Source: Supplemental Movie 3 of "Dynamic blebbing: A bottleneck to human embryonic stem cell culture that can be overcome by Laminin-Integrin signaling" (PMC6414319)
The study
The authors dissociate cultured cells, replate them and film them live, to study the membrane blebs that form at the cell surface and how these relate to attachment to the dish. They compare human embryonic stem cells with three other cell types.

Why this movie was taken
It is part of the four-cell-type comparison (human prostate cancer cells, mouse embryonic fibroblasts, mouse embryonic stem cells, human embryonic stem cells). The caption does not name the cell type; movie order and the 2 min frame interval indicate mouse embryonic stem cells (D3 line). These are normally grown on inactivated mouse fibroblast feeders, so some cells in view could be feeders; the paper does not say. No drug treatment or fluorescent marker is described for this comparison. Single-panel phase contrast, 40x objective, BioStation IM incubator microscope. The printed clock runs from 0 h 00 min 01 s to 0 h 18 min 00 s (rounds 1 to 10 of 601); many file frames are repeats. Scale bar 10 µm.

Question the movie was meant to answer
How do the surface, shape and attachment of these cells behave after replating, and how does this compare with the other cell types?

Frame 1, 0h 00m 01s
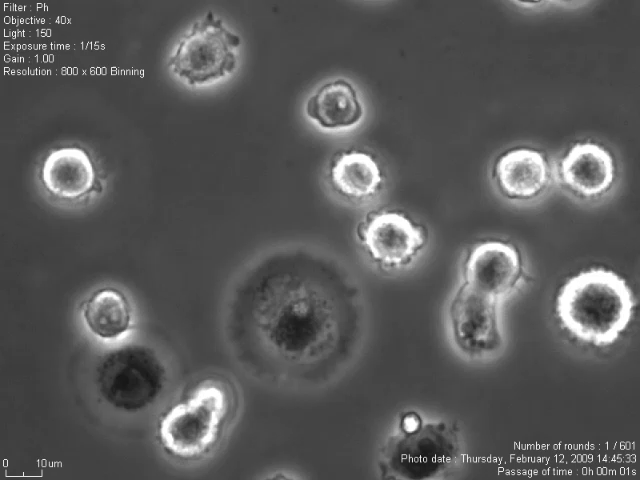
These are freshly dissociated cells, probably mouse embryonic stem cells, that have lost their neighbours and their grip on the dish and must rebuild both. In a suspended cell, a contractile actin-myosin cortex under the membrane generally holds the cell round. Where the cortex tears or detaches, internal pressure pushes the membrane out as a bleb, which is pulled back once actin and myosin reassemble beneath it. Attachment works against rounding: integrins bind the substrate, and actin polymerisation drives a thin lamella outward. The film asks how these two behaviours balance in this cell type.

At the start the population is at mixed stages. Most cells, about 11–15 µm across, are still round and tall, giving strong phase halos, so they are weakly spread at best. Several carry small knobs or ruffled projections around their margins; one still image cannot say whether these are active blebs, ruffles or retraction remnants. At least three cells have already engaged the substrate. The clearest is a disc about 35 µm wide, with a broad thin skirt around its granular centre. Two others have lost their halos and gone dark: one has a very faint skirt and lies between a small round cell and a bright two-lobed one, and the other, cut by the field edge, is fringed with ruffles. The disc's size could mean a feeder fibroblast, as could that of the large, still-round cell, about 20 µm across. A few cells touch, including a round cell against an elongated, granular partner, either re-adhering or incompletely separated.

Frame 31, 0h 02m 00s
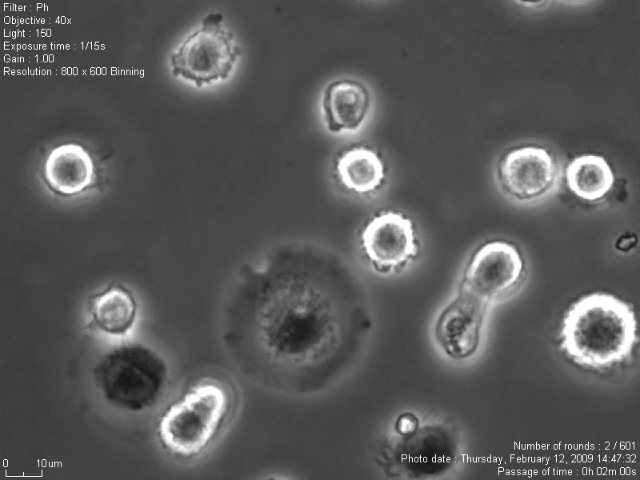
The cells are actively remodelling their surfaces within two minutes, so the knobs and projections are mostly not inert retraction remnants. The small lobed cell has lost its side lobes and carries a new bulge at its base, while a neighbour has traded broad marginal lobes for small knobs. Smooth bulges fit pressure-driven blebs; irregular, phase-dark flaps, such as those beside the outer cell of the round pair, look more like actin ruffles. In other cells a bleb typically swells for 10–30 s and retracts over 1–2 min (PMC4632591), so this sampling catches each bleb once or twice at most and cannot follow its cycle.

The flattened disc has widened slightly, to nearly 40 µm, but its skirt now has a notch and dark marginal spots, probably local retraction and ruffling as it spreads. The large round cell has shifted about 7 µm, suggesting weak attachment. The joined pair has swung and narrowed at its waist, probably through cortical contraction, but remains connected; a single two-lobed cell is also possible.

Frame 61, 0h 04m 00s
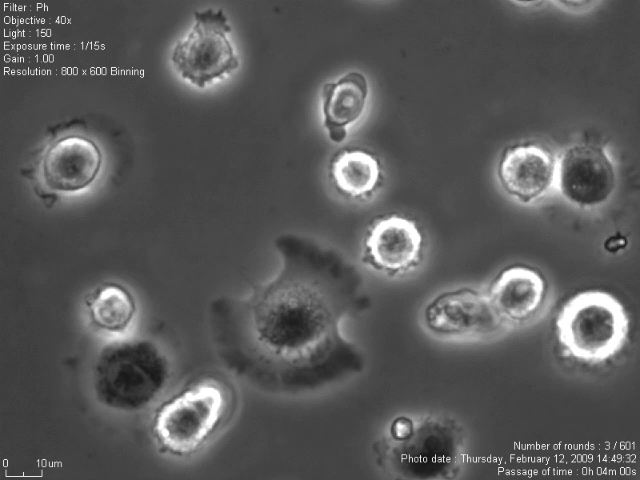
Attachment is now gaining in several cells, while the flattened cell turns from even spreading to tension-driven shaping. Its skirt has collapsed inward at the earlier notch and on the opposite flank, leaving concave edges between broad, dark-rimmed lobes. Actomyosin probably pulled in the weakly anchored margin while adhesions held the lobes out.

The outer cell of the round pair has lost its halo and darkened, with faint projections around it. This fits rapid flattening, and its earlier flaps being ruffles, although loss of refractility through damage is possible. The isolated round cell opposite has dimmed and extended a ragged, thin skirt nearly 30 µm across, a clearer case of lamellar spreading. The top cell's single knob has become a ragged fan, suggesting actin protrusion focused on one side.

Blebbing continues elsewhere: the small lobed cell has lengthened, with smooth bulges at both ends. The joined pair has swung again without separating, so its hold on the dish remains weak.

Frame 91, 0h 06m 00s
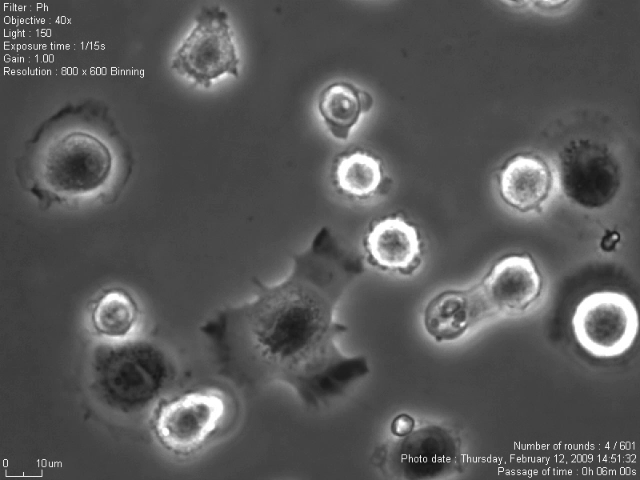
Spreading is now recruiting more cells, and each begins with a thin lamella while the cell body is still tall. The large round cell has pushed out a broad, phase-dark skirt, roughly 6 µm beyond its bright body, on the flanks facing the round pair and the joined pair; its free flank shows only a narrow rim. Actin-driven protrusion is evidently under way on one side before the body flattens. In the isolated cell on the opposite side, the ragged skirt has filled into a nearly continuous ring and the body has dimmed, a later step. The darkened outer cell of the pair now has a faint, wide skirt, which makes damage less likely.

The flattened disc is becoming polygonal: its concave edges have deepened between narrower, dark-tipped lobes, probably adhesion sites resisting actomyosin pull. The top cell has likewise become angular.

The small lobed cell has rounded up and replaced its top bulge with one at its side, so blebbing persists. The joined pair has drawn apart over a longer bridge, possibly two cells separating or one stretching.

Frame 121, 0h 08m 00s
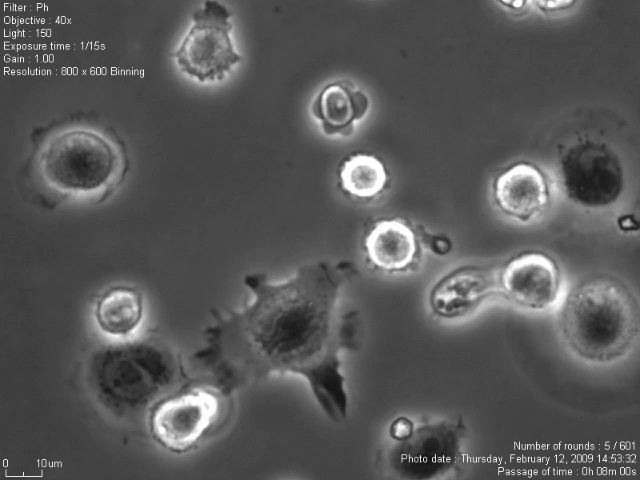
Spreading has its most dramatic step so far: the large round cell has gone from tall to flat within one interval. Its halo has largely vanished, exposing granular cytoplasm, and on its free flank the lamella has run out from about 11 to 22 µm from the cell centre, an advance of about 5 µm per minute, now visible as a faint, smooth arc. This probably reflects actin polymerisation as new integrin contacts let the rounded cortex yield; neighbours and the field edge hide the other flanks. The smoothness of that edge contrasts with the isolated cell opposite, whose ragged skirt has partly withdrawn while its body widened, so its margin is not yet firmly held.

The flattened disc has drawn in its upper lobe and pulled its lower one into a narrow, dark-tipped spike, while new ruffles crowd the opposite side. Anchorage at those lobes therefore lasted only minutes.

The small lobed cell now bears smooth bulges on several sides, so blebbing has increased there without visible spreading. The lower central round cell holds a 5 µm sphere at the end of a thin stalk, either a tethered bleb or a drifting particle caught against it. The joined pair remains connected, with its granular part elongated.

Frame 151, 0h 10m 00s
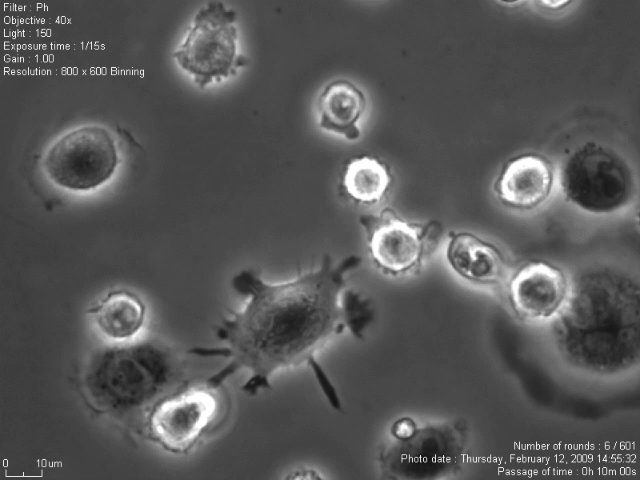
The spread cells have now moved from extending their edges to contracting and reworking them. The flattened disc has pulled in most of its skirt, leaving a body about 20 µm across its short axis with dark stubs, narrow spikes and fine threads radiating from it. Actomyosin tension probably drew the membrane back around the few points still anchored. In fibroblasts, contraction of this kind follows a phase of smooth outward spreading (PMC2581916). The threads could be retraction fibres or new filopodia.

The large cell keeps flattening: its granular body has widened, but its leading edge has slowed to roughly 1–2 µm per minute, reaching about 24 µm from the centre on the free flank and 30 µm beneath the joined pair. The faint arc has become a thick, scalloped, phase-dark rim, suggesting the lamella edge is ruffling or thickening as outward growth slows. The isolated cell opposite has lost most of its visible ragged skirt, though a very thin lamella could escape phase contrast.

Round cells remain dynamic. The small lobed cell has lost its side bulges, keeping a basal one, so its blebbing rises and falls. The lower central round cell has sprouted broad flaps, and no stalked sphere remains there. The joined pair swings again, its granular half rounding up, still connected.

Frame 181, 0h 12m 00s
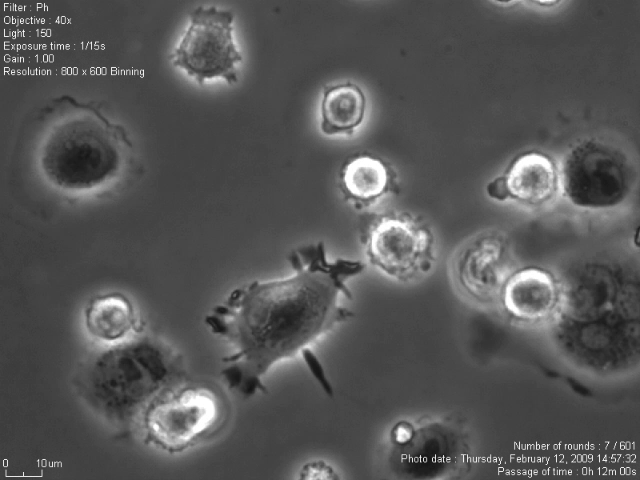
Spreading continues to reach more of the population, but margins keep turning over rather than staying fixed. The isolated cell opposite has put out a thin lamella with a crisp, wavy, phase-dark edge, and its faint skirt now spans just over 30 µm. This supports renewed actin protrusion after its earlier withdrawal. The large cell has lost most of its thick dark rim, and its free edge has drawn inward by about 4–7 µm, so those ruffles were transient and the lamella is now retracting there. Its centre has flattened enough to show round, nucleus-like outlines clearly.

The flattened disc has replaced its side fan and several spikes with ruffles mainly at two ends. One spike persists at about 13 µm long, but its tip has slid roughly 4 µm toward the body, so it is being reeled in rather than held at a firm adhesion.

The granular half of the joined pair has become a pale, concentric disc about 16 µm across, while its partner stays sharp. This loosely held half has probably tipped out of the focal plane; brief spreading or swelling is less likely.

Blebbing persists: the lower central round cell has swapped broad flaps for many small knobs, and the inner cell of the round pair has grown one 5 µm bulge.

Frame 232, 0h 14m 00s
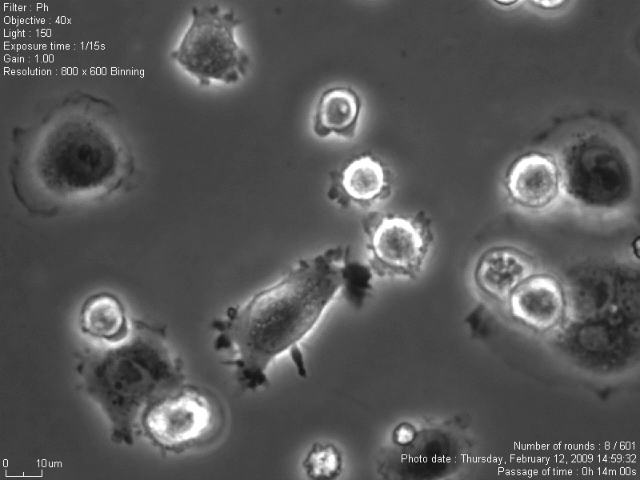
The flattened disc is polarising: it has narrowed at its waist from about 18 to 14 µm while keeping a length of roughly 40 µm, with dark ruffles gathered at its two ends. Actomyosin is probably drawing in the sides while actin-driven protrusion and adhesion persist at the poles. Its lone spike has shortened further, to about 8 µm or less, and its tip has come in by another 9 µm or so, so retraction of that flank is nearly complete.

A second spread cell is going the same way. The dark flattened cell beside the two-lobed one, until now a rough disc, has been drawn into an angular shape with a tapering, dark-tipped process, again as if tension pulled the margin in between anchored points.

Elsewhere, lamellae are becoming established. The isolated cell opposite now has a dark, ruffled margin around most of a skirt about 33 µm wide, and the outer cell of the round pair shows a clear, scalloped lamella, which weighs strongly against damage.

Its round neighbour has lost its 5 µm bulge, as expected for a retracting bleb, and a loosely attached round cell drifting in from the field edge is studded with small knobs. The joined pair's granular half is again a sharp-edged sphere, about 14 µm across.

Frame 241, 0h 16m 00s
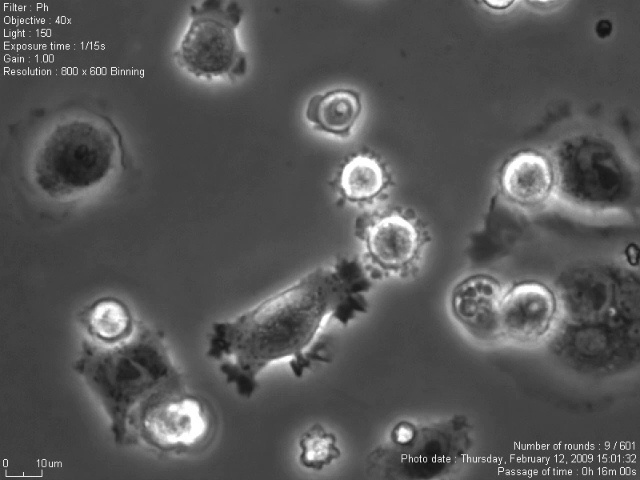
Protrusion is shifting to new sites on spreading cells, while blebs keep turning over on round ones. A dark, jagged sheet about 15 µm across has appeared beneath the inner cell of the round pair, in the gap above the joined pair, and a dark band runs on from it along the outer cell's flank. It is probably an actin-rich ruffling lamella of the outer cell, its round partner or the large cell; their overlap hides which. The large cell has lost its dark flank ruffle, but its free edge has moved out again by about 2–3 µm, so its earlier retraction has reversed. The flattened disc holds its elongated form with fan-like ruffles at both ends, but where its spike was retracting a branched ruffle has formed, so that flank can still protrude. The isolated cell has lost most of its dark rim, so that ruffling was not lasting.

The small lobed cell has exchanged its basal bulges for one broad side bulge, and both central round cells now bear mostly small, rounded knobs, consistent with blebbing.

The joined pair has swung again, still connected. Its granular half still holds dark globules 2–3 µm wide, like those it carried several minutes ago, so they are probably vacuoles; blebs seen from above or early degeneration remain possible.

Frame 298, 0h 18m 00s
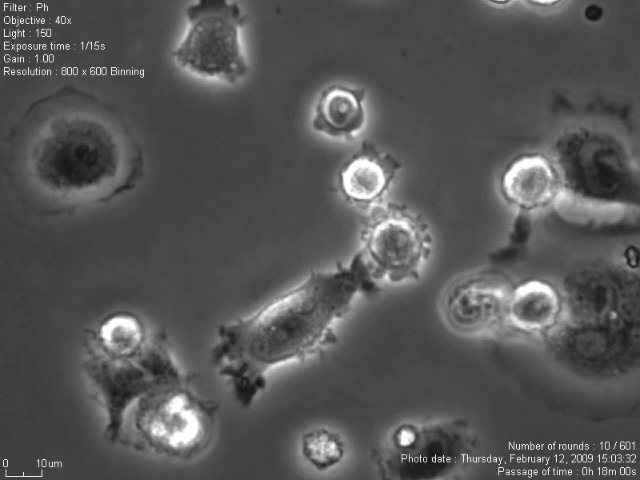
Protrusion is consolidating in the spreading cells while others still contract and rework their margins. The isolated cell has pushed its lamella into a nearly complete, smooth-edged skirt about 36 µm across, consistent with renewed actin polymerisation around its circumference. The large cell's free edge has advanced a further 3 µm or so, back to about 25 µm from its centre. The outer cell of the round pair has thick ruffles on its free side, away from the large cell. The top cell is now triangular, with concave flanks between a broad leading fan and two corners, probably tension between anchored points.

The flattened disc has lost its branched flank ruffle, leaving small stubs. One end has narrowed and reaches the edge of the lower central round cell; whether they adhere is unclear. Beside the angular flat cell, a small round cell has shifted about 5 µm to lie over it, and the bright two-lobed cell has put out a ruffled fringe, so it may be starting to spread.

The jagged sheet has shrunk to a narrow stalk under the inner cell of the round pair, so it probably belonged to that pair.

The small lobed cell has replaced its broad bulge with angular flaps, and the upper central cell has similar ones, so some round cells may be shifting from blebbing towards actin-driven protrusion. The joined pair's granular half is pale-rimmed again, probably out of focus.

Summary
Replated cells are rebuilding their hold on the dish while their cortex stays contractile. In general, actin polymerisation and integrin adhesion spread a cell, whereas actomyosin tension rounds it, pulls in loose margins and drives blebs where the cortex weakens.

At 0 min most cells were round and at least three were already flat, one as a wide disc. By 4 min the disc's skirt had collapsed between lobes, the outer cell of the round pair had darkened, and the isolated cell had begun a ragged skirt. The large cell flattened between 6 and 8 min, its lamella advancing about 5 µm per minute; the edge slowed by 10 min, drew back by 12–14 min and advanced again by 18 min. The disc cell retracted to spikes at 10 min, then narrowed into an elongated form with ruffles at both ends at 12–18 min. A second flat cell became angular from 14 min. The isolated cell's skirt came and went before reaching about 36 µm at 18 min. Several smaller cells stayed round throughout, exchanging knobs, bulges and flaps. Spreading was therefore staggered and reversible, and few individual protrusions lasted.

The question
The movie answers this partly. Within 18 min, some cells attach and spread by lamellae and ruffles (4, 8, 14 and 18 min), while others stay round with changing surface projections (4, 10, 14 and 18 min). Smooth bulges that come and go fit blebs, but jagged flaps look more like actin ruffles, and two-minute sampling cannot follow single bleb cycles. Spread cells show few bleb-like bulges, so blebbing goes with weak spreading here; cause is not shown. In fibroblasts, blebbing likewise dominates first contact, before smooth protrusion and then contraction (PMC2581916).

The companion movies, assigned to cell type by their order, place these cells nearer the prostate cancer cells and fibroblasts. Those also change within about 9 min from round cells into cells with ruffled lamellae. In the movie taken to show human embryonic stem cells, most cells instead carry several smooth blebs, many about 4–8 µm wide, still present near 11 min; a few become smooth and round, and few flatten. Cell density and time since plating may differ between movies. Adhesion strength was not measured, and feeders may be among the larger spreading cells.

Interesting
1. Starting size does not predict the order of spreading. Two cells of about 14 µm began to flatten by 4 min, before the 20 µm cell, while central cells of 13–14 µm stayed round; the smallest also stayed round. So feeders alone may not explain who spreads; moderately likely, from few cells. Test with labelled feeders, or fix and stain for Oct4 after filming.

2. The flattened large cell shows at least two nucleus-like outlines (10–18 min). It could be a binucleate feeder, a fused cell or two overlapping cells; low confidence, because vacuoles can look similar. Test with a live DNA dye plus a membrane marker.

3. A small round cell that sat beside the angular flat cell at 0 min overlaps it at 18 min, while the bright two-lobed neighbour begins to put out a fringe against it. Cells may be adhering to one another as well as to the dish. The overlap is clear, and the round cell itself shifted about 5 µm in the last interval, but adhesion is a guess. Test with E-cadherin imaging, calcium removal or gentle flow.

